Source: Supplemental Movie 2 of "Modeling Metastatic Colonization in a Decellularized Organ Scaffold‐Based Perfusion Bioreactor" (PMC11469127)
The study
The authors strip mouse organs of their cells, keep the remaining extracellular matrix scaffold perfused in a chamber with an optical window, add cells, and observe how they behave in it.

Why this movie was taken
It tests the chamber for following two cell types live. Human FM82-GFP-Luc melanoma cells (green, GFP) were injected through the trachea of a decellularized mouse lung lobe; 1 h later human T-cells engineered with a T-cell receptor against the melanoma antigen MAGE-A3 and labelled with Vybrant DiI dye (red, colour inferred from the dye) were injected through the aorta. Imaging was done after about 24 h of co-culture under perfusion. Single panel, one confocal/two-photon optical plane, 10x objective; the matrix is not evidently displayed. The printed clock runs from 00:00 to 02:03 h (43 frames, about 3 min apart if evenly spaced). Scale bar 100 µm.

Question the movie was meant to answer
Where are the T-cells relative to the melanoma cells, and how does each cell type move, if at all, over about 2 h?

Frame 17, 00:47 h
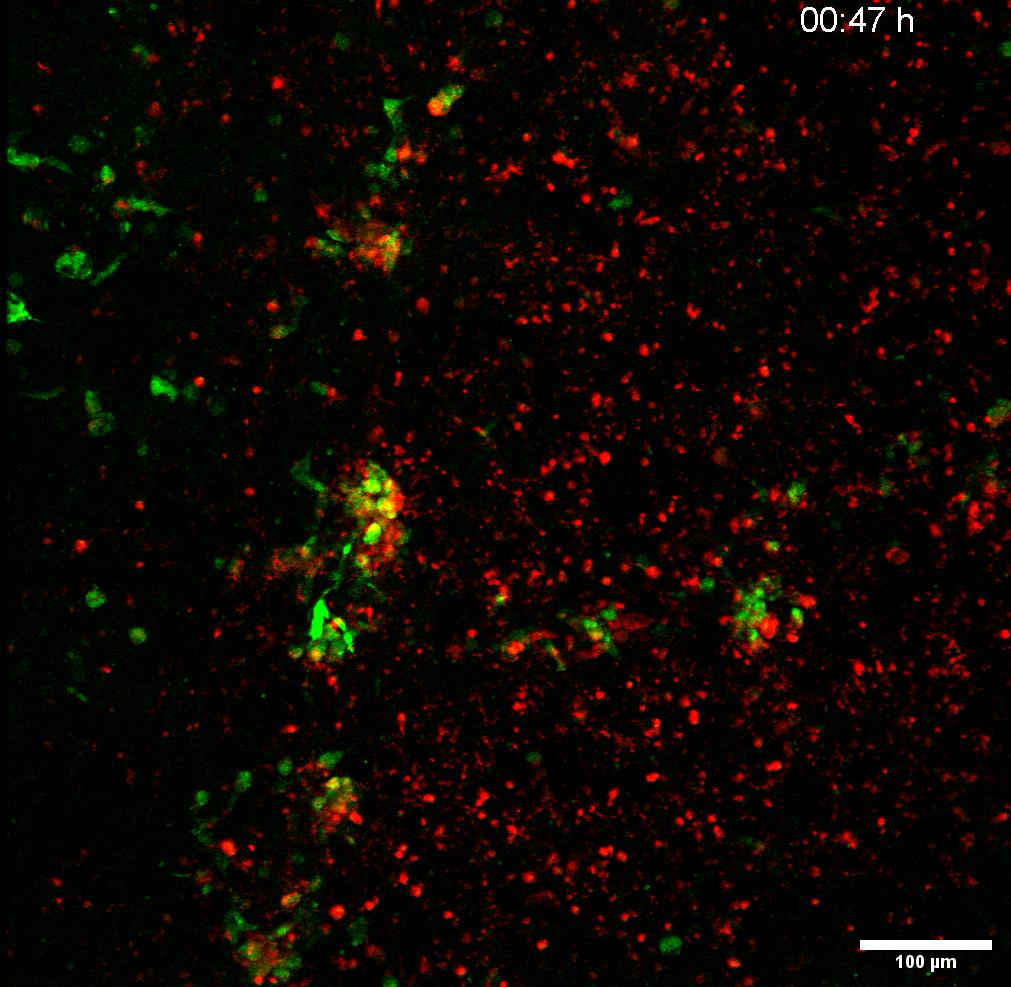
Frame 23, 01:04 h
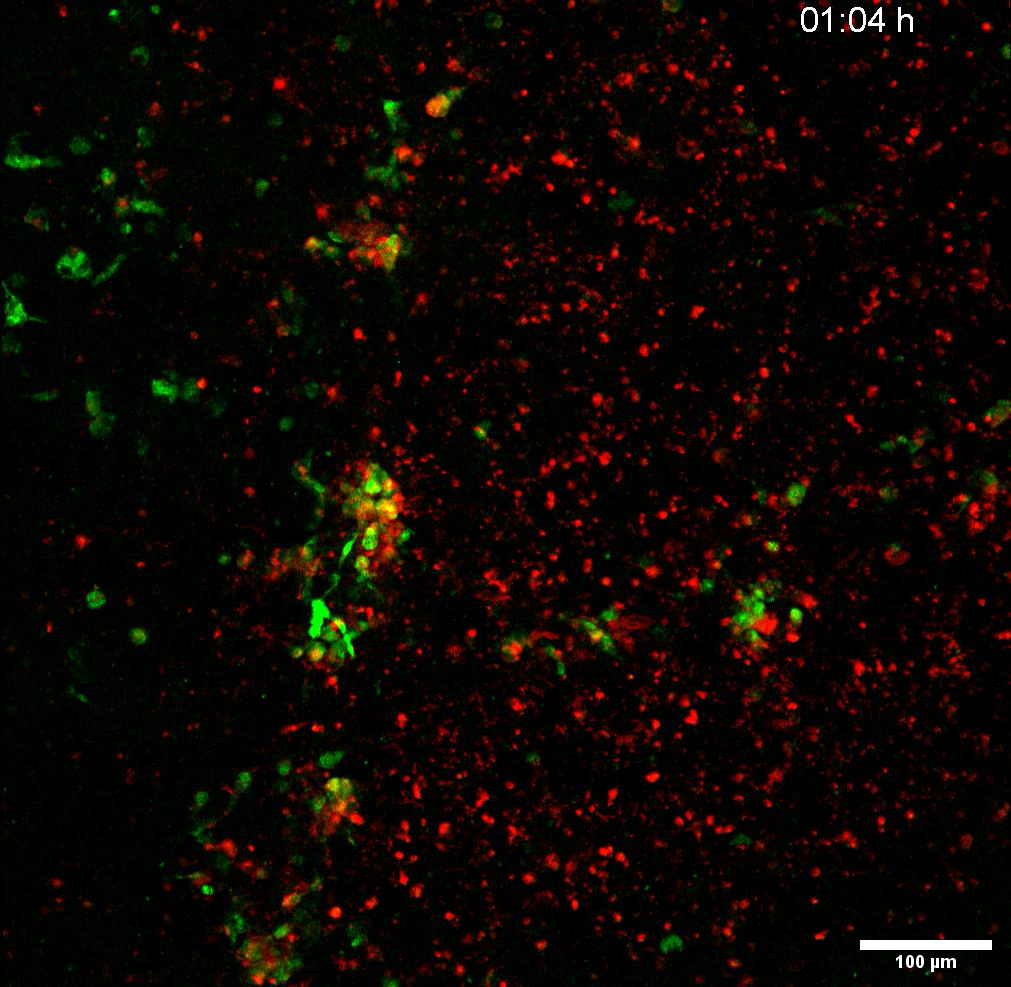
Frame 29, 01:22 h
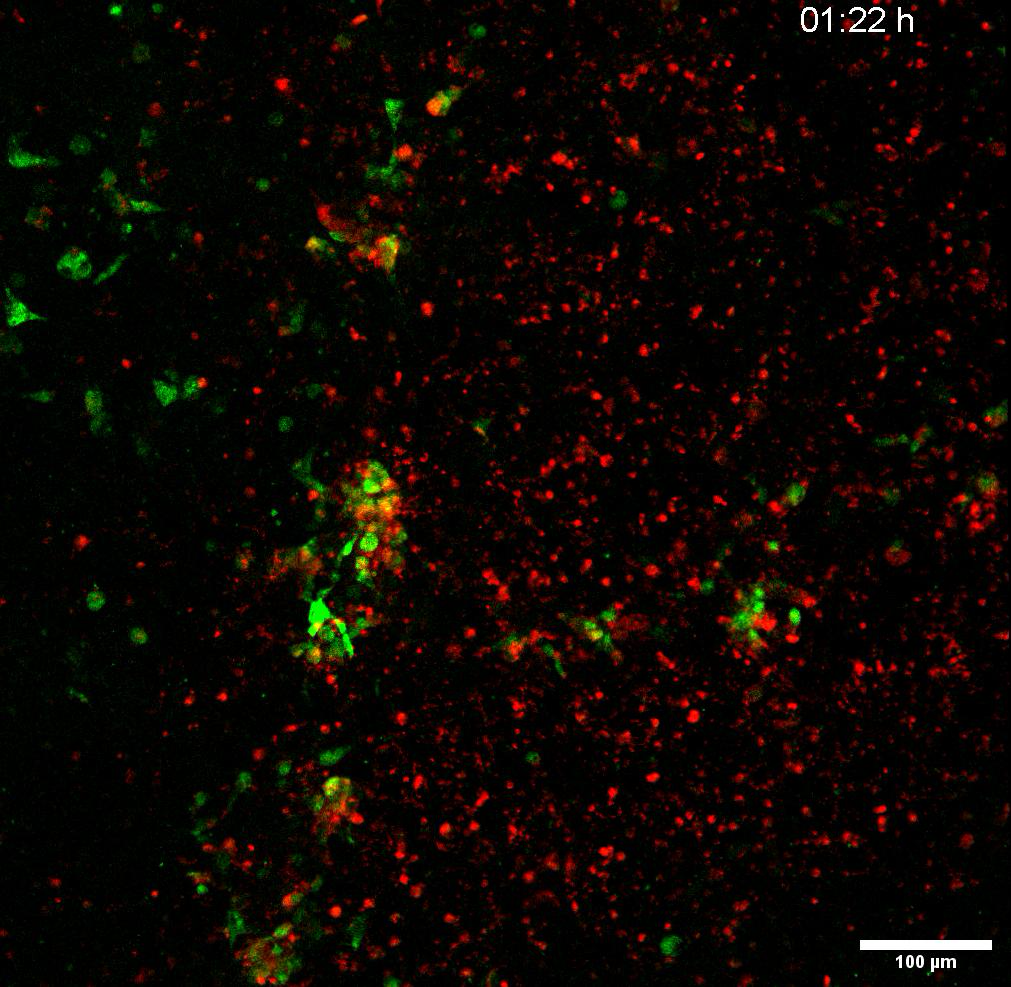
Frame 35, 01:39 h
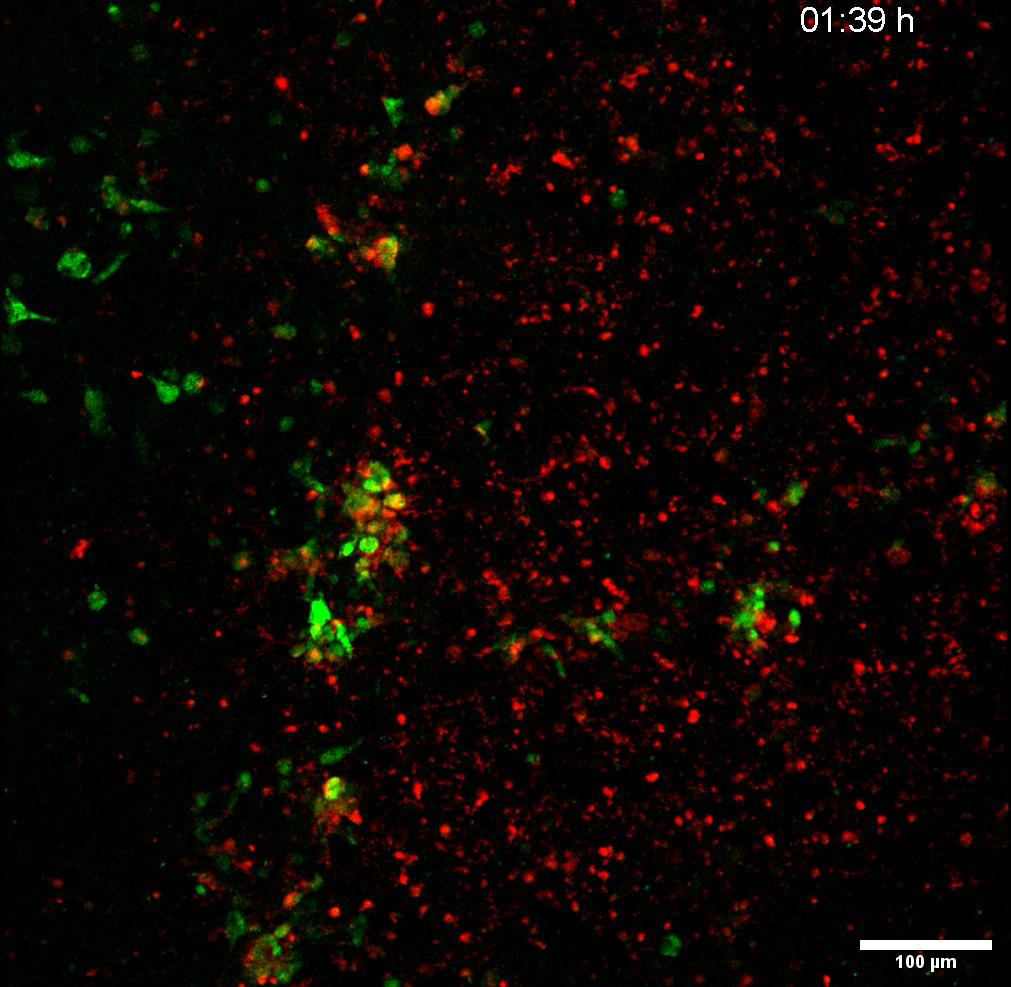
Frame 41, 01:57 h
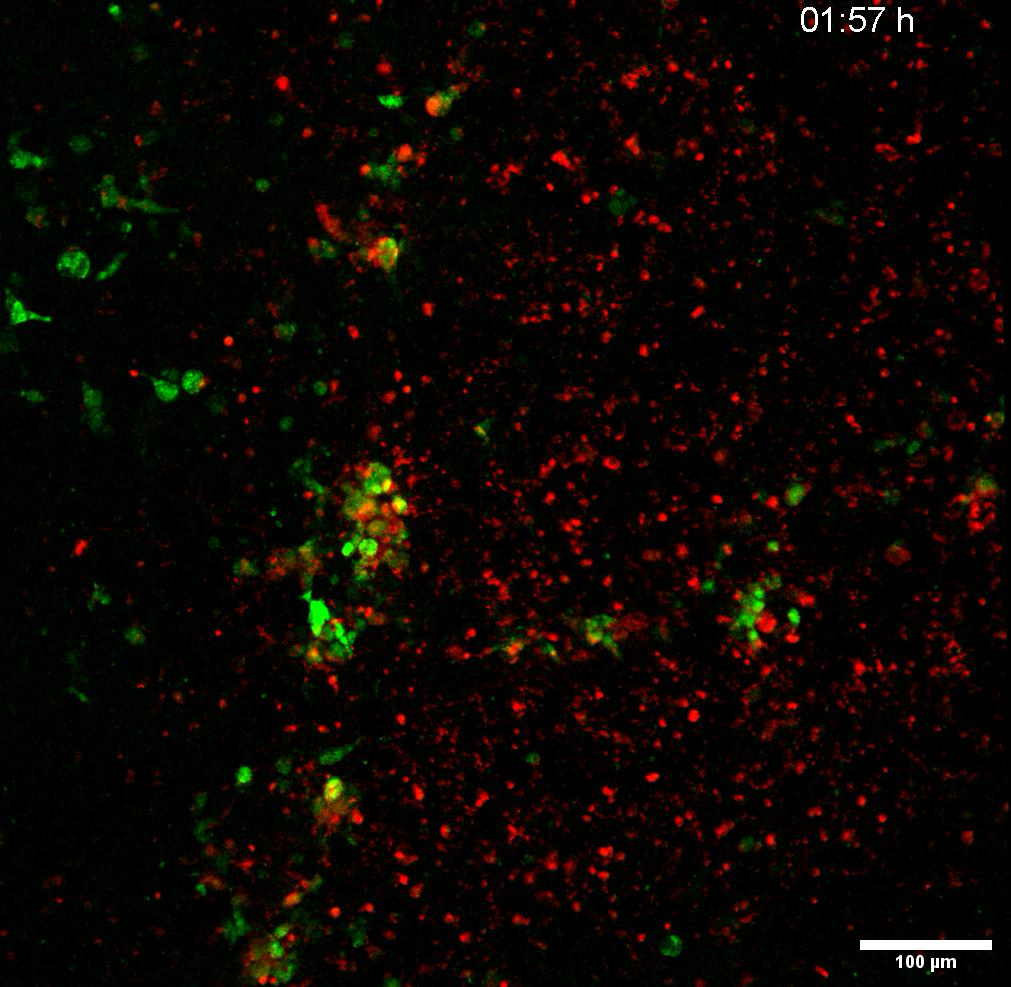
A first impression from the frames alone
A melanoma cell rounds and brightens after a T-cell-sized body arrives and stays. Seen: a DiI body is present beside a dim melanoma cell at 00:47, where none was evident three minutes earlier, and DiI signal remains there to the end while the melanoma cell becomes rounder and more than twice as bright. Established elsewhere: adherent targets often round up after an effective T-cell hit, before membrane failure. Inference: this may be the best candidate for a functional contact, because a shape response follows arrival. The cell contracting or shifting into the optical plane would also brighten it, and other melanoma cells round up without a T-cell.

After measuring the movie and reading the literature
Melanoma cell shifts and brightens beside arriving T-cell
One faint melanoma cell brightened nearly fourfold after a T-cell-sized dyed body appeared beside it, but it had become rounder before the body appeared, its outline then grew rather than shrank, and a second cell that gained such a body did not brighten, so a T-cell attack is not shown.

Human T-cells carrying a melanoma-specific receptor were perfused into a cell-free mouse lung scaffold holding GFP melanoma cells. Did one faint melanoma cell respond to a T-cell that settled beside it? The tests that could decide this, a receptor-negative control, depth data and a death reporter, do not exist here, and the tests I could run do not support it.

Most of the event is real. At 00:47 a round DiI body 6.7 µm across appears at the cell's upper right edge; red there jumps from 16 to 139 in one frame. It remains to the end, dimmer and elongated. The cell's in-plane GFP rises 3.7-fold with a turn at frame 17. Masking the body gives frame 16, range 14-17, so the rise may start slightly before it. A dim red object was already at that spot, so the body may simply have come into focus.

The claimed order fails. Axis ratio rose from 0.62 to 0.88 in frames 13-16, before the body appeared, and fell to 0.73 some way after it, before recovering to 0.87. The outline did not contract: depending on smoothing it grew from 106 to 166 µm² or from 125 to 153 µm². Its centre moved 9 µm, the old lower half went dark and the new profile overlaps the DiI body. A cell moving into the optical plane explains this. The field as a whole did not refocus at 00:47, so the shift is local.

Counts give no support. More than twofold brightening occurs in 7 of 69 cells with DiI nearby and 5 of 58 without. Of 14 abrupt, lasting DiI arrivals, two were beside a clearly green cell, and only this one brightened. The other, its bright neighbour, became compact essentially before its body came and then dimmed. Some cells contract or enter the plane with no T-cell near. The only other movie has no T-cells.

The paper says T-cells cover almost immotile melanoma clusters and plots displacement and speed from one bioreactor; this cell's shape and brightness are not reported. The nearest study finds that engineered T-cells make melanoma cells lose projected area before lysis (PMC8484462), the opposite area trend. Most single contacts with solid-tumour cells leave the target alive (PMC8410835).

Seen, in one cell: a DiI body's appearance, brightening at about the same time, shift, enlargement and overlap. Untested: true contact, depth and cause. I put unrelated movement into the plane at 60%, a T-cell-triggered response at 20% and movement onto the T-cell at 10%. It is a lead for a z-stack, not evidence of a functional hit.

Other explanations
1. T-cell-triggered response (damage, or detachment and ballooning into the plane), about 20%. For: brightening onset near frame 17, 75 min of apposition, antigen-specific T-cells tested against FM82 by 51Cr release. Against: rounding came first; area grew; no fragmentation or GFP loss seen by 01:59; only 1 of 2 arrivals was followed by brightening, the other cell going 43 to 34; that neighbour became compact (circularity 0.51 to 0.80 by frames 28-30) essentially before its body appeared at frame 30.
2. Melanoma cell moves onto, or partly round, the T-cell, about 10%. For: green strand, centroid shift, emptied lower half, deformed dimming DiI body. Against: overlap at 10x/0.40 NA in one plane looks the same; the shift is mostly along y, not along the strand; seen in 1 cell.
3. A different melanoma cell rising into view, or mitotic rounding, about 9%. For: the lower half empties as the upper half fills. Against: the profile is continuous between frames.
4. DiI bleed or display artefact, about 1%. Against: the rise survives masking and unmixing; saturation <=0.3% of pixels.

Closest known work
PMC8484462 (opened) is nearest: F5 TCR-transduced CD8 T-cells on M202 melanoma; killed cells first lose projected area and gain density, before biomass loss. Same: engineered TCR, melanoma, target shape over time. Differs: outcome known there; here the area grows and outcome is unknown. What is left as new is one uncontrolled example in a decellularized lung scaffold with the opposite area trend.
PMC8410835 (opened): in 3D, lag to death of MEC-1/OVA targets 1.8 ± 1.5 h; 60-70% (MEC-1/OVA, BLM) or >90% (B16F10/OVA, MV3) of single contacts leave the target alive. So survival over 75 min says little.
PMC9647090 (opened): round tumour cells are killed better than flat ones; roundness may precede attack, as it precedes arrival here.
PMC10453162 (abstract only): melanoma cells can engulf cells; bears on rival 2.
PMC8100528 (opened): T-cell contact behaviour on neural cells; distant.

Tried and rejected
Whole-field drift: rejected to frame 42. General local refocus at 00:47: rejected by nearby red landmarks. DiI bleed: rejected by masking and unmixing. Field-wide link between nearby DiI and brightening: none (7/69 against 5/58); the measure does find the target (5.8-fold). Abrupt persistent arrivals: 14 found, 2 beside a clearly green cell, 1 followed by brightening, too few for a test. Limits: fixed discs mix brightening with movement, low-signal cells give inflated ratios, 'nearby' is within about 15 µm, not contact, and breakpoints for other brightening cells were unreliable, so no null distribution of onset times was built.

